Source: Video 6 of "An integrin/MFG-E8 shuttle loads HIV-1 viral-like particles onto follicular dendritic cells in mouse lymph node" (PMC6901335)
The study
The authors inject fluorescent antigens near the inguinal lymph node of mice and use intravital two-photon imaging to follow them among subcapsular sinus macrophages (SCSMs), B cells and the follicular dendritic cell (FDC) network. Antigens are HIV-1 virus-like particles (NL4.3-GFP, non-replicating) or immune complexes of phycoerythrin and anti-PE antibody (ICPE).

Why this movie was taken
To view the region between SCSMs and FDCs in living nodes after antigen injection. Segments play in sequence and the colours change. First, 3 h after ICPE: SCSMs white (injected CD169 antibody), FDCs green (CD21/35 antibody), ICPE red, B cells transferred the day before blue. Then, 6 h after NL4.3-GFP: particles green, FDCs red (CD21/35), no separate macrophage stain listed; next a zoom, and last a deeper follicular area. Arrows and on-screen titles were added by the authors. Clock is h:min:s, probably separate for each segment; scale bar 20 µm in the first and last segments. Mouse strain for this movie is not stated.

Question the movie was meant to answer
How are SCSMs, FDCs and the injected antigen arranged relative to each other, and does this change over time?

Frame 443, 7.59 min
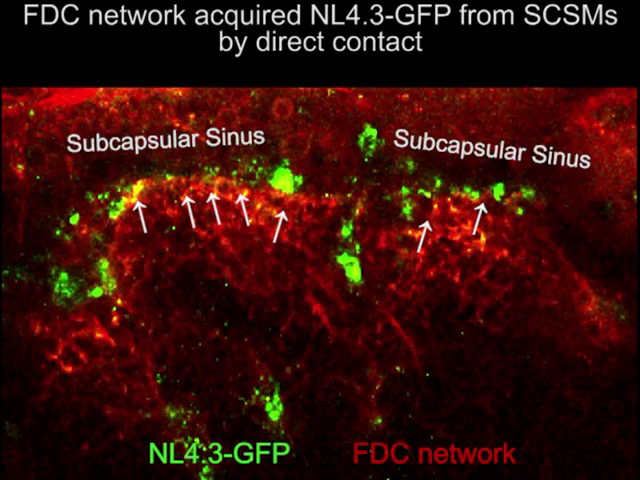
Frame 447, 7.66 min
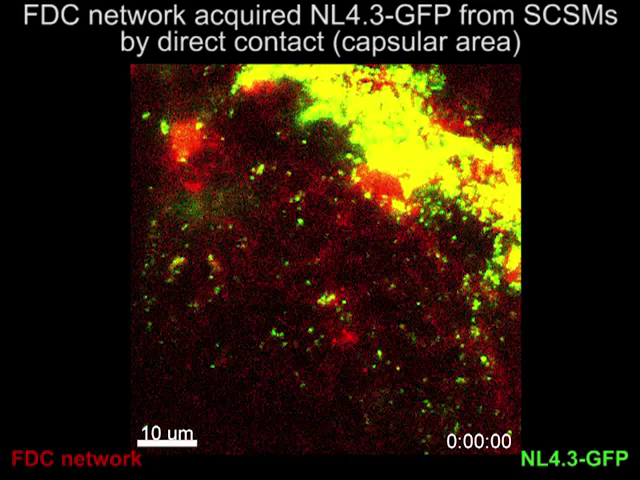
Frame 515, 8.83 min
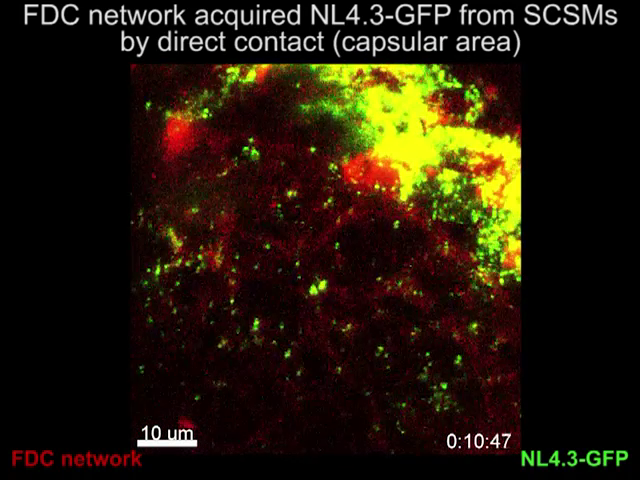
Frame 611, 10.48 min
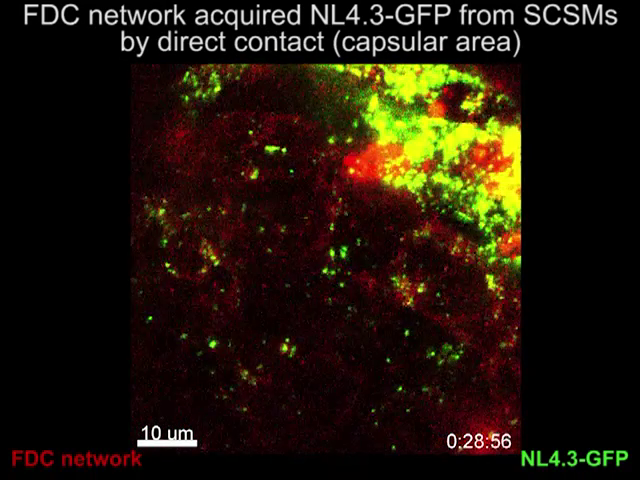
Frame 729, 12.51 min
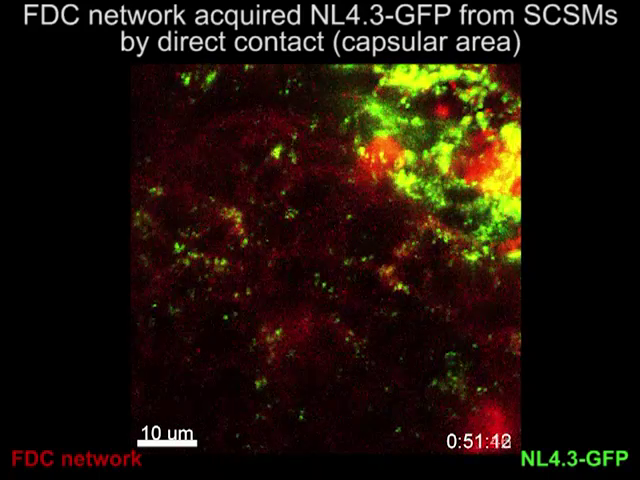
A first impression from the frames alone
Rare, very bright CD21/35-positive motile cell leaves the antigen store without visible particles. An elongated bright cell separates from the patch at about clock 30 min, and a similar one crosses elsewhere a few minutes later. The notes call them labelled B cells. What remains unexplained is why so few cells are bright when follicular B cells generally express CD21/35. They may be CD21-high, marginal-zone-like B cells, cells that acquired antibody near the sinus, or other motile cells with channel autofluorescence. The patch shrinks after the first departure, so part of this apparent anchor may be docked motile cells. Lack of visible GFP argues against bulk antigen carriage by these cells but not against small loads.

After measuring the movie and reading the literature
Bright motile cells: probably dye-labelled B cells
A few bright red, lymphocyte-sized cells crawl near the virus-particle store in one mouse lymph node movie, but they look like the dye-filled transferred B cells of a sister movie, whose dye shares a detector with the antibody label, so their red colour does not show that they carry the FDC marker.

What the cells are could not be tested: this segment has no B-cell channel, its red fluorophore is unstated, and no record tells whether dye-labelled cells were transferred into this mouse. What follows on identity is inference.

Seen: three tracked appearances of bright red, motile, lymphocyte-sized objects in one segment, at least two cells. One of the three emerges at the edge of the orange patch at about 28:30 and is clear by 30:05. Another was far from the patch at 1:30-8 min, so leaving the antigen store is not a rule. The apparent pairs at frames 615 and 619 are blends of successive images.

No particle signal rides on them: 0 of 7 masks has a green pixel above 100, while 7 of 20 red masks in Video 9 have ten or more. Small loads remain possible.

The patch shows its largest area loss at the one departure, but another sizeable loss has no departure, the area partly recovers, and the band fades throughout. Docking and passing cannot be separated.

The first reader asked why few cells are bright if follicular B cells carry CD21/35. The likeliest answer, about 50%, is that the brightness is transferred-cell dye. Methods state that CMTMR and PE share one detector. All 7 masks are filled to the centre, as are declared red B cells in Video 9, though one hollow outline in this segment is resolved. Where B cells and CD21/35 antibody have separate colours, most B cells show no clear antibody signal.

Against this: the legend lists no transferred cells here; some steps, 13-14 um/min, are faster than the mean B-cell speeds in Figure 7, mostly 2-10 um/min, though short steps and whole-track means are not the same measure; thickness or blending may fill a ring; and 13 of 521 B-cell detections in Video 5 were antibody-high and left unexamined. Antibody-bright B cells (about 25%) and cells that took up free antibody (about 15%) therefore remain real rivals. Nothing singles out a marginal-zone-like subset.

The source does not discuss these cells, but Figure 7 and Videos 8-9 show B cells visiting and leaving the same macrophages. PMC9072412 already reports B cells returning from the sinus to the follicle, some with antigen. What remains new is an unidentified colour, which the shared detector most simply explains. A record of cell transfer, or the raw channels, would settle most of it.

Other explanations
1. Lymphocyte truly bright with injected CD21/35 antibody (CD21-high or internalising B cell): about 25%. For: the legend names the channel CD21/35; no transferred cells listed; 13 of 521 B-cell detections in Video 5 are antibody-high. Against: filled in 7 of 7 masks; most transferred B cells not visibly labelled. A marginal-zone-like cell is a subset, about 5%; nothing in the movie distinguishes it.
2. Myeloid or other motile cell that took up free antibody or PE near the sinus: about 15%. For: filled; fast steps. Against: lymphocyte size; no particle uptake in 0 of 7 masks.
3. Broad autofluorescence: about 5%. Against: core green about 0, versus G/R 0.23-0.27 for the stationary orange cell of the deeper segment and 0.32 for the patch; display colour is only suggestive.
4. Other or unknown: about 5%.
Separate question, docked in the patch or merely passing: undecided. One departure coincides with the largest patch step, but area partly recovers and the red increase at 605-611 also fits a cell arriving in the plane just before leaving.

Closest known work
PMC6901335 (source, opened): Figure 7 and Videos 8-9 show transferred B cells touching VLP-bearing SCSMs and moving off, b12 cells with VLPs on the uropod; same place and look, but identity declared.
PMC9072412 (opened), nearest independent paper: intravital imaging of reporter-positive post-germinal-centre B cells that pause at SCS macrophages, re-enter the follicle and acquire CD169-labelled material and immune complexes. Same movement; differs in immunised mice, a genetic reporter, and no antibody-bright phenotype. What is left as new here is only an unidentified red colour.
PMC3365896 (opened): lymphocytes near SCSMs acquire CD169+ blebs, enriched in IL-17-committed and NK cells; another route to a bright label, not CD21/35.
PMC4358226 (opened): transferred dye-labelled naive B cells scan antigen-bearing FDCs.
PMC6105623 (not opened, abstract): memory B cells in a subcapsular niche.

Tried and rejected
Surface-ring test: 7 of 7 masks filled; control search for hollow outlines gave one usable case (frame 645), while the other top hits were the scale bar or the band edge. Autofluorescence by colour: unlike patch and deep orange cell. Two cells in tandem: blended frames. Patch shrinkage as proof of docking: n = 1, other fluctuation, later recovery. Search for CD21/35-bright motile cells in Video 5 and Video 6 segment 1: 1.1-2.6 green candidates per frame versus 7-80 blue B cells by the same detector; the green hits were not individually verified, so absence is not shown. Literature searches on CD21-high lymph-node B cells and in vivo CD21/35 labelling gave nothing closer.

